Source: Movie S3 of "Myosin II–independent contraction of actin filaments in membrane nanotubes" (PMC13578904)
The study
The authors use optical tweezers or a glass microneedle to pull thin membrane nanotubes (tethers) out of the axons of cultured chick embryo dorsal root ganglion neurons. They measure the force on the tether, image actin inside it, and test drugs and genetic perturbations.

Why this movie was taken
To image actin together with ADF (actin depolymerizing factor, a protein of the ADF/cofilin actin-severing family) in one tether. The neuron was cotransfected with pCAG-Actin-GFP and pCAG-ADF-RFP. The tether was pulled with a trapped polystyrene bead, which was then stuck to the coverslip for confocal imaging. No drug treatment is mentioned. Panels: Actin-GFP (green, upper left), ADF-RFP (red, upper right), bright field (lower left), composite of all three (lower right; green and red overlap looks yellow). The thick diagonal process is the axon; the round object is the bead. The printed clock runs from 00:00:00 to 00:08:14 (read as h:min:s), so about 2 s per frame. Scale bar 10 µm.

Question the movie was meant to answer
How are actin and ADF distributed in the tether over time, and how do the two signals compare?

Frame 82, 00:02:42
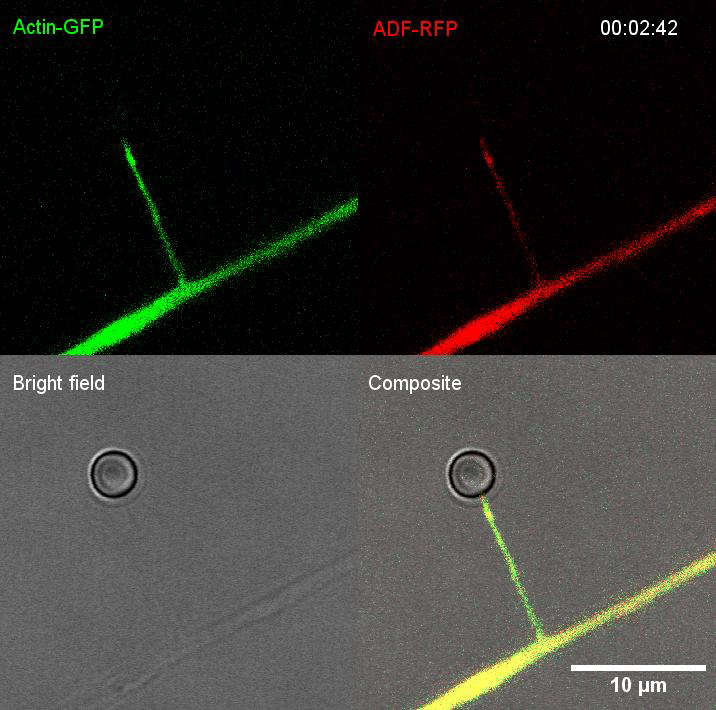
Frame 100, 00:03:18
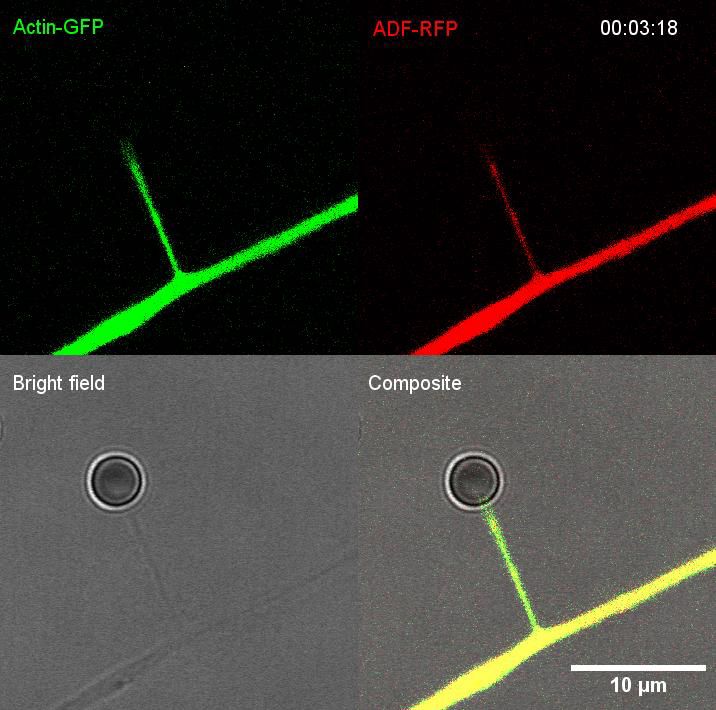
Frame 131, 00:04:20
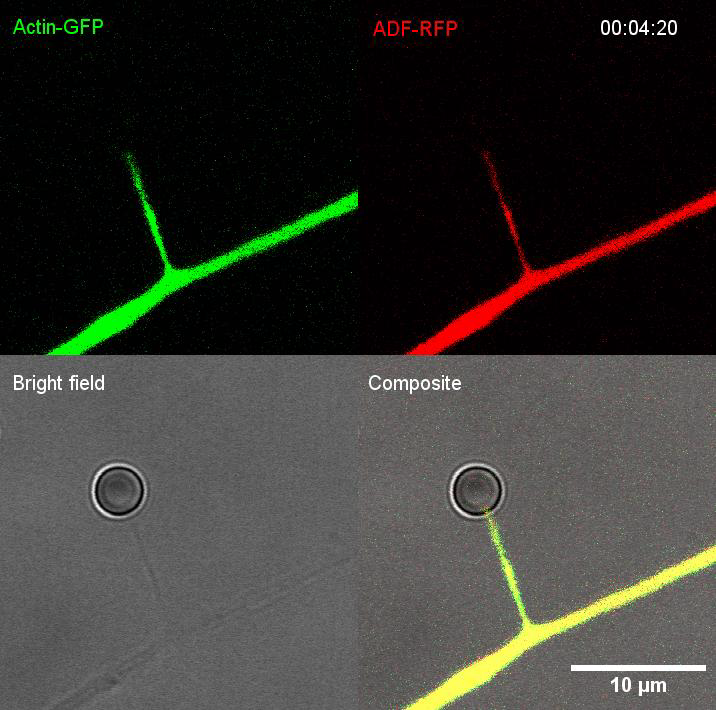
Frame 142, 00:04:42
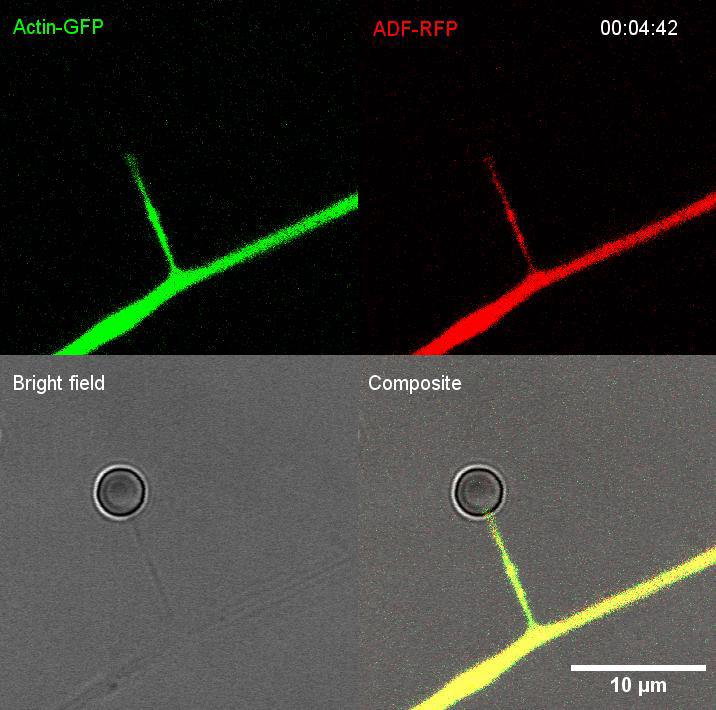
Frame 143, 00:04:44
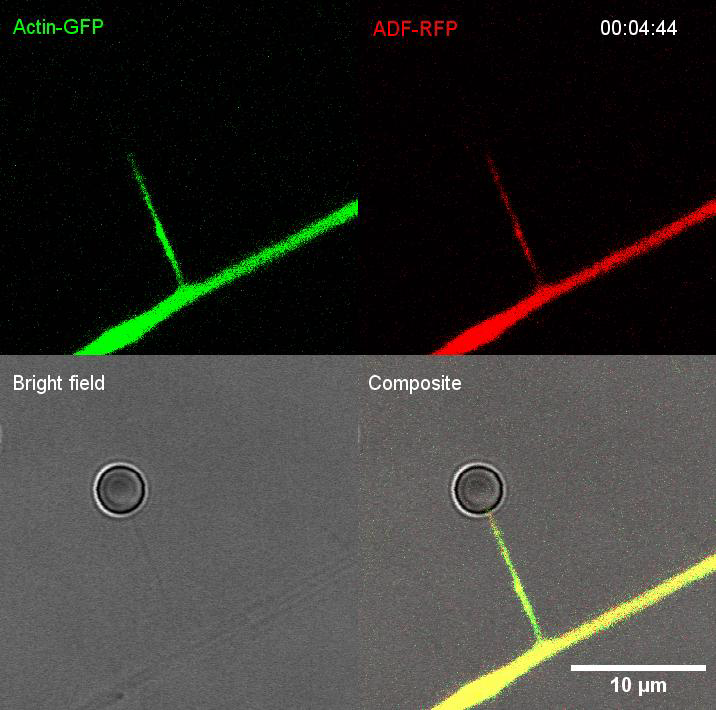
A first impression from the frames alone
A tether on a surface-stuck bead shortens by about a fifth, bends its axon, then stalls. Seen: from 2:48 to about 4:10 the tether loses about 2.3 µm at a falling rate, then holds for about half a minute, while the axon near the junction is drawn into a peak more than axon farther along. Known: a plain lipid tube at constant membrane tension pulls steadily and has no reason to begin shortening abruptly after minutes. Inference: actin inside the tube probably started to contract, coil or shorten and was balanced by axon tension. The delay before onset and the plateau are the unusual parts. A rise in axonal membrane tension or a moving bead could also give it.

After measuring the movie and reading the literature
Tether pulls its axon, stalls, then snaps
In one tether, a thin membrane tube pulled from a nerve fibre shortened by about a fifth and bent the fibre, held for half a minute, then partly let go within one 2-second frame, which fits one slow round of the actin-based pulling and failing that the source paper already describes.

What cannot be tested comes first: this is one event in one tether, with no force trace, no drug and no actin-free control. The two other movies (0 of 2) are needle-held and do not show it. The cause therefore rests on the paper's data from other tethers.

The observation itself is real. From frame 86 the tether lost 2.2-2.3 µm (19%) along a slowing curve with a time constant near 46 s, then stayed flat for about 32 s, while the axon bent at the tether foot from 4 to 11 degrees.

The reader's main worry, a sliding bead, could be tested. Two faint spots in averaged bright-field images mark the substrate. Against them the bead moved 0.5 µm, partly as lasting creep, and the axon did the rest. A refocus coincides with the start, but most of the shortening follows in steady focus.

The telling event comes just after the reader's interval. Within one frame the tether lengthened by 1.33 µm, the axon fell back and the bead sprang away, yet the tube stayed attached. A mid-tube actin/ADF clump recoiled from the bead, one nearer the base stayed put, and outer-tube actin fell 37%. This suggests a lost mechanical link in the outer tube. Bead and axon recoil put the plateau pull at 2.0 and 2.7 times the later resting pull.

Several measurements fit less well. The two gauges disagree. Only 60% of the length returned at once and the rest took about two minutes, whereas the paper's force collapses finish within about a second. The build-up is about ten times slower than its fitted rate. Outer-tube actin was already fading during the pull.

Still, the paper describes this kind of event: slow actin-dependent pulling, sometimes saturating, then sudden failure, beginning after about a minute. Its Fig. S2a trace closely resembles this one. The delay and plateau are thus ordinary. The nearest other paper reports actin-filled tethers that coil, shorten and pull a bead. What remains is that Movie S3, cited only for colocalisation in the passages read, contains such a cycle, visible because the axon is soft. Fig. 4 could not be opened.

One lead was tested and weakened. The outer stretch seemed to shorten by 28% and the inner by 6%, but clumps also slide by more than a micrometre while tether length is steady, so they are poor marks.

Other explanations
1. Bead slides toward the axon (the reader's refuter): tested and excluded as main cause; 0.5 of 2.2 µm by substrate marks, though about 0.3 µm of lasting creep is real. <0.03.
2. Drift or refocus artefact: tested; the marks stay still at the jump and most loss is in steady focus. It does spoil the intensity rise at onset. <0.02.
3. Rising membrane tension in a passive tube: not testable without a tension probe. It predicts neither a one-frame release with the tube attached nor an internal recoil, but could explain the slow part of the recovery. About 0.06.
4. Axon moving by itself: the kink is at the tether and falls at the release. About 0.03.
5. Release by peeling of the tether foot or of glue on the bead, rather than an actin link breaking: explains the length jump, less well the recoil confined to the outer tube. About 0.15 for the release step only.

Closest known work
PMC13578904 (source, opened): same tethers, same slow load and sudden fail, read out as trap force. Left over: the length change and axon bend in Movie S3.
PMC8960877 (opened, passages): nearest other paper; bead-held tethers fill with F-actin over about 150 s, coil, 'and hence' shorten and pull with 20-80 pN. Same shortening with traction; differs in cells (not axons) and in blaming actin/myosin twist.
PMC5478281 (opened, passages): pulled axon balances force as 2T sin(delta), the basis for using the kink as a gauge; no tether.
PMC4337605 (abstract only): cofilin shortens actin's helical pitch by about 25%; no filament shortening shown there.
What is left as new is small: one measured length change and axon deflection for a known kind of event.

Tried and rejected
The first axon tracker caught panel text and the first bead tracker failed; both were replaced. A second bead at the left edge is cut off and appears late, so it was not used as reference. The actin rise at onset (about 95k to 165k) is confounded by refocus. The lower clump was not separable from the mid clump before about frame 130. Reading the clumps as fixed marks of uneven contraction was downgraded after a check. Axon displacement in S1 and S2 gave nothing usable. Absolute force and axon tension were not claimed because no trap was on.

